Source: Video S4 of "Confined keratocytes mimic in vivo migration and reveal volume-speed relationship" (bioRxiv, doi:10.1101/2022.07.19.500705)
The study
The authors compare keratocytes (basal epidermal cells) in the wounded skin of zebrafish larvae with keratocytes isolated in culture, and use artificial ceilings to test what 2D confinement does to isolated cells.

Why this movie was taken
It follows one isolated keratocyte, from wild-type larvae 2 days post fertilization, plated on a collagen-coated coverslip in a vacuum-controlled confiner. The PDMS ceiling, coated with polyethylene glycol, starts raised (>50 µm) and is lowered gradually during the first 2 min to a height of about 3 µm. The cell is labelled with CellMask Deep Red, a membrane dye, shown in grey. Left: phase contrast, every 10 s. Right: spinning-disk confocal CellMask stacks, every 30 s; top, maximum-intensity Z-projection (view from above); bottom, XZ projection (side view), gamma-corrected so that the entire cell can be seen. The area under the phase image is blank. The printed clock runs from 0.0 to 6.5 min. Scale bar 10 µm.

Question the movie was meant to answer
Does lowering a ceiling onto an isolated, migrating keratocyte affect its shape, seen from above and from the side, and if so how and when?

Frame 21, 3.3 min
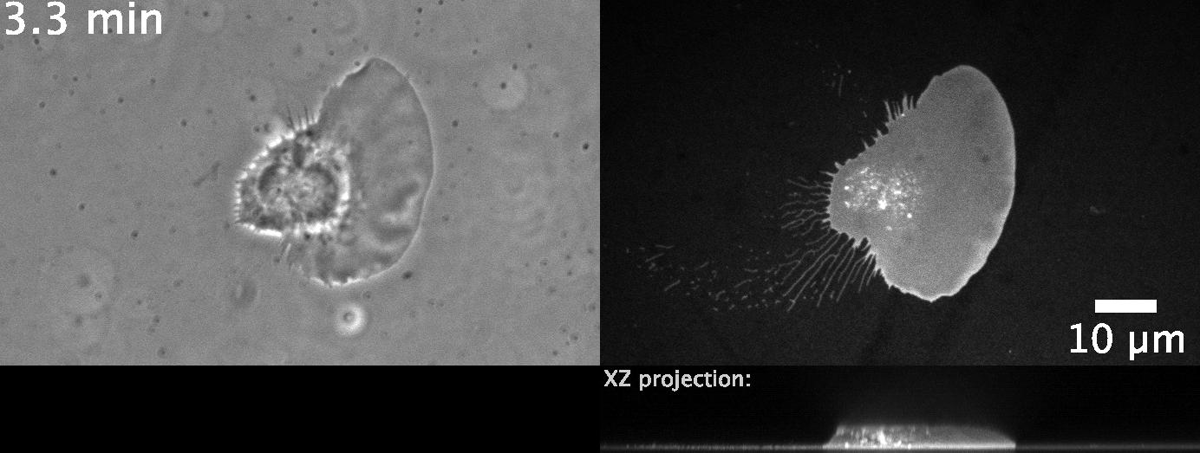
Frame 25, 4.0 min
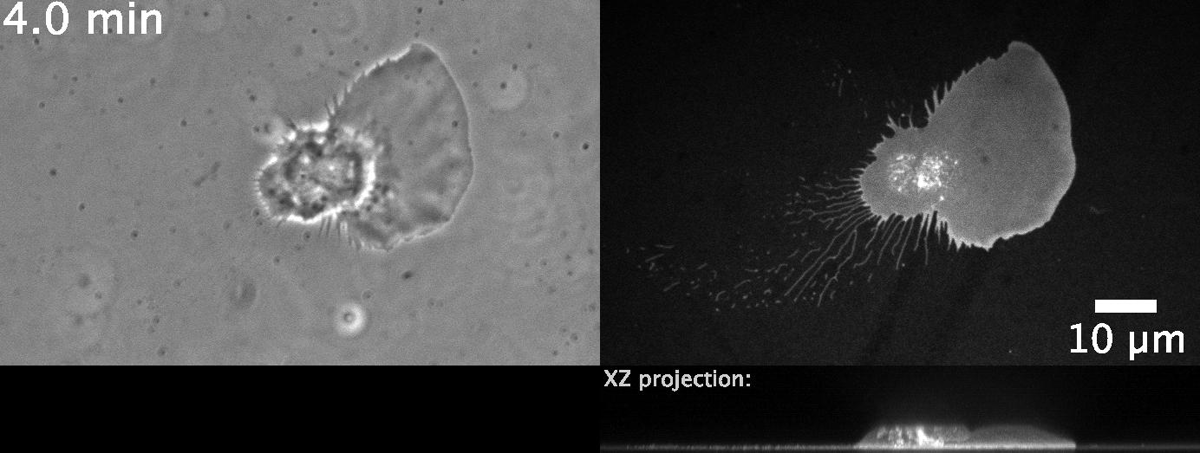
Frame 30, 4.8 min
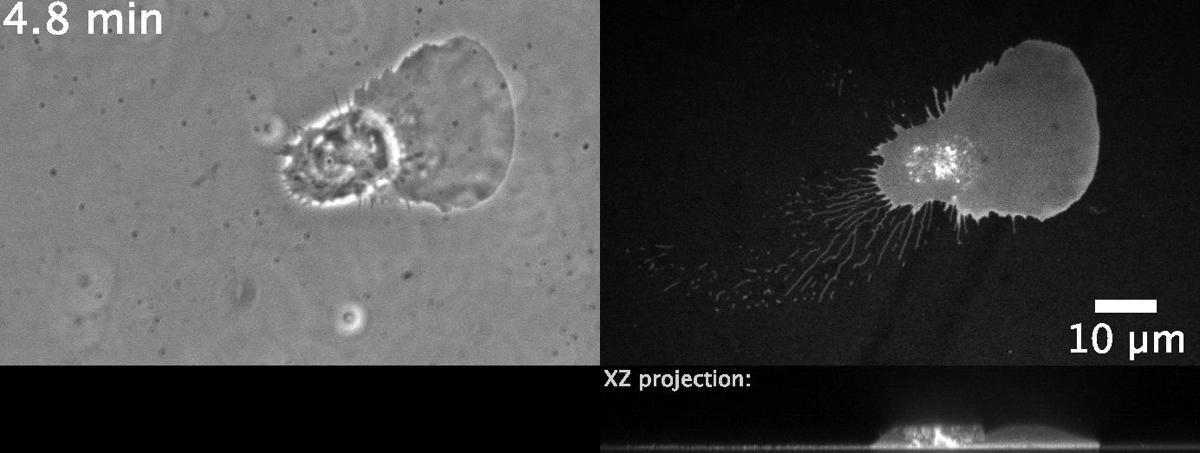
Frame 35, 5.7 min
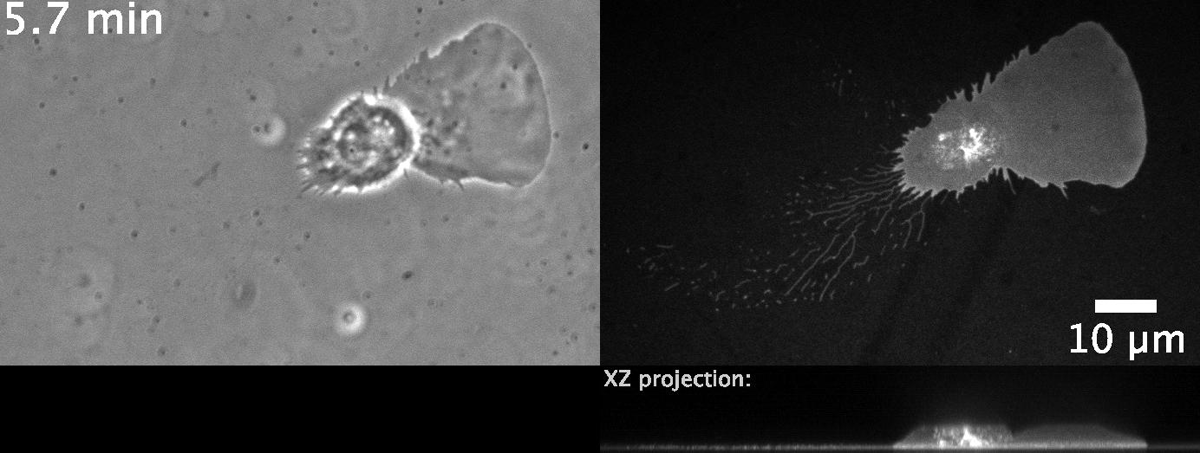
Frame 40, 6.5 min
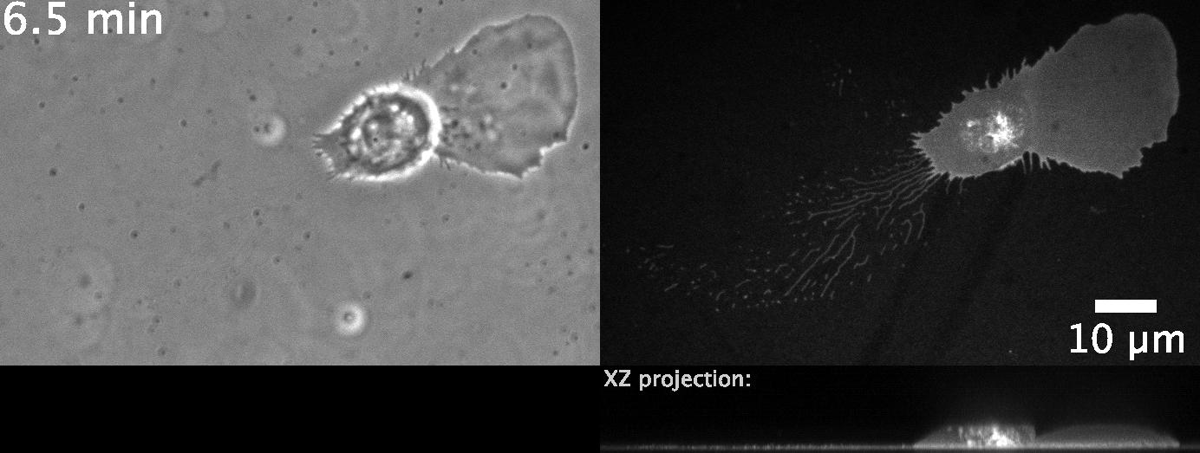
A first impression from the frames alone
The lamellipodium swells into a second compartment two minutes after the squeeze ends. Seen: body height is settled by about 1.5 min and the sheet is a continuous wedge at 2.5-3.0 min. Only from the 3.5 min stack does a dip, later a sharp step, separate the body from a smooth rounded swelling. A phase-bright rim grows along the front of the body in step with this (weak at 1.8-2.5 min, strong by 5-6.5 min), although body height does not change. In the late top views the sheet is also dimmer than the body and tail, as expected if its dorsal and ventral membranes no longer share one optical slice. That supports real thickening, although bleaching contributes. Inference: an active process such as an actomyosin or nuclear constriction at the front of the body, or dorsal membrane lifting off its actin like a broad, stable bleb, builds the boundary after passive squeezing has ended. The barrier mechanism is a guess, and axial blur inflates the thickness.

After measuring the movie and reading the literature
Apparent late groove in squeezed cell is unproven
In one crawling fish skin cell flattened by a ceiling, the thin front sheet thickened during and just after the squeeze, as the authors report; a groove later appears between body and front, but a groove present all along would have been hidden in this side view, so its late start is not shown.

The test that matters most went against the finding's timing. The side view keeps the brightest point across the whole width of the cell, so tall lobes beside the body can hide a groove in front of it. I built model cells on the measured outlines with a groove that never changes. The projected groove was invisible at 3.0 min and emerged later, mostly from 5 min, simply because the side lobes withdrew. The model is shallower than the data, so it does not prove a constant groove, but the late appearance in the side view cannot date one. The deciding measurement, a single-plane reslice through the body, cannot be made from this file.

The swelling itself is real but earlier than claimed. Apparent sheet height rises from 1.6 µm (mostly blur) to 2.6 µm at 2.0 min and 3.3 µm at 3.0 min, then stays level. The confined sheet has a plateau with a sharp upper edge, whereas light above the unconfined sheet fades smoothly. The paper says this: the lamellipodium bulges up, often to the ceiling.

One line of evidence for a late change survives. The phase-bright rim along the front of the body roughly doubles between 2.5-3 and 5 min, while stationary debris and the rear rim stay flat, so focus drift is not the cause. Against a simple reading, one flank brightened too, the rim was also bright at 1.0 min, and it stops growing while the dip deepens. I give about 55% to a genuine late steepening of the boundary, in 1 of 1 cells.

Mechanism is untested. There is no actin, myosin, nuclear or volume label here. An ordinary boundary suffices: an unconfined keratocyte has a notch at the body front, and the Fig 3A cell has a dark line there before confinement and a step after it. Fig S3A's confined cell looks flat, and S3's confined cell has a thin halo, so the groove and rim are not general on these examples.

The nearest known result is the slow mode of unconfined keratocytes, with a swollen front and thinned rear lamellipodium. This cell does slow, from 0.15 to 0.07-0.09 µm/s, but its front is about five times thicker, and it first sped up to 0.20. In that study blebbistatin induced the gap, so the first reader's test may come out opposite.

Verdict: thickening confirmed and already in print; groove seen, its delay unproven; active barrier not supported by any measurement. Low interest until the original stacks are resliced.

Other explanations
Projection only, groove constant: onset and growth reproduced by the model, dip tracks valley width r = -0.90, n = 7. Against: modelled depth is smaller than measured; front rim doubles with focus controls flat. About 35% as a full account, about 80% as a contributor to the apparent onset.
Slow-mode-like thinning of the rear lamellipodium (PMC10449835): for, slowing with the groove, and the paper's population-level loss of speed and volume under confinement. Against: front thickness about 3 µm here against 0.56 µm; speed first rose (0.20 µm/s at 2-3 min); order of slowing and groove unresolved; valley thickness is below what the blur can resolve. About 25%.
Active actomyosin or nuclear constriction: no label; in unconfined keratocytes blebbistatin induced the gap. About 15%.
Bleb-like lift of dorsal membrane: dome shape fits, no cortex marker, dome began during the squeeze. About 10%.
Blur, gamma or bleaching only: thickening survives vertical-profile test; under 5% as full account.
Rivals overlap.

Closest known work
PMC10449835 (opened in passages): unconfined slow keratocytes have a swollen front and thinned rear lamellipodium next to the body, reversible, induced by latrunculin, blebbistatin, loading by neighbours or 1% PEG. Same: two-part lamellipodium, slowing. Differs: no ceiling, front 0.56 µm not about 3 µm, no volume difference between spontaneous fast and slow cells. Left as new: only a possible confined version, in 1 cell, with unproven timing.
PMC4522647 (opened in passages): confined non-adherent melanoma cells, leader bleb with myosin-rich neck trapping contents. Differs: adhesion-free bleb.
PMC8253594 (listing only): cofilin-1 at leader bleb necks. 
PMC12582641 (listing only): stress fibres rotate the keratocyte body; no confinement.

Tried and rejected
Blur-only dome: rejected by vertical profiles. Dip onset as a clock: rejected by the occlusion model. Focus drift as cause of the rim: rejected by debris and rear-rim controls. Footprint shrinkage: fixed threshold gave 838 to 560 µm², a bleach-following threshold 844 to 804, so an artefact. My earlier wording that the dip points were monotonic was wrong (0.98 µm at 5.0 min). CellMask dimming as thickness: indecisive. Vesicle-based body centre failed in early frames; hand-placed centres used for frames 7-19. Searches 31 and 32 found no paper on this in confined keratocytes.

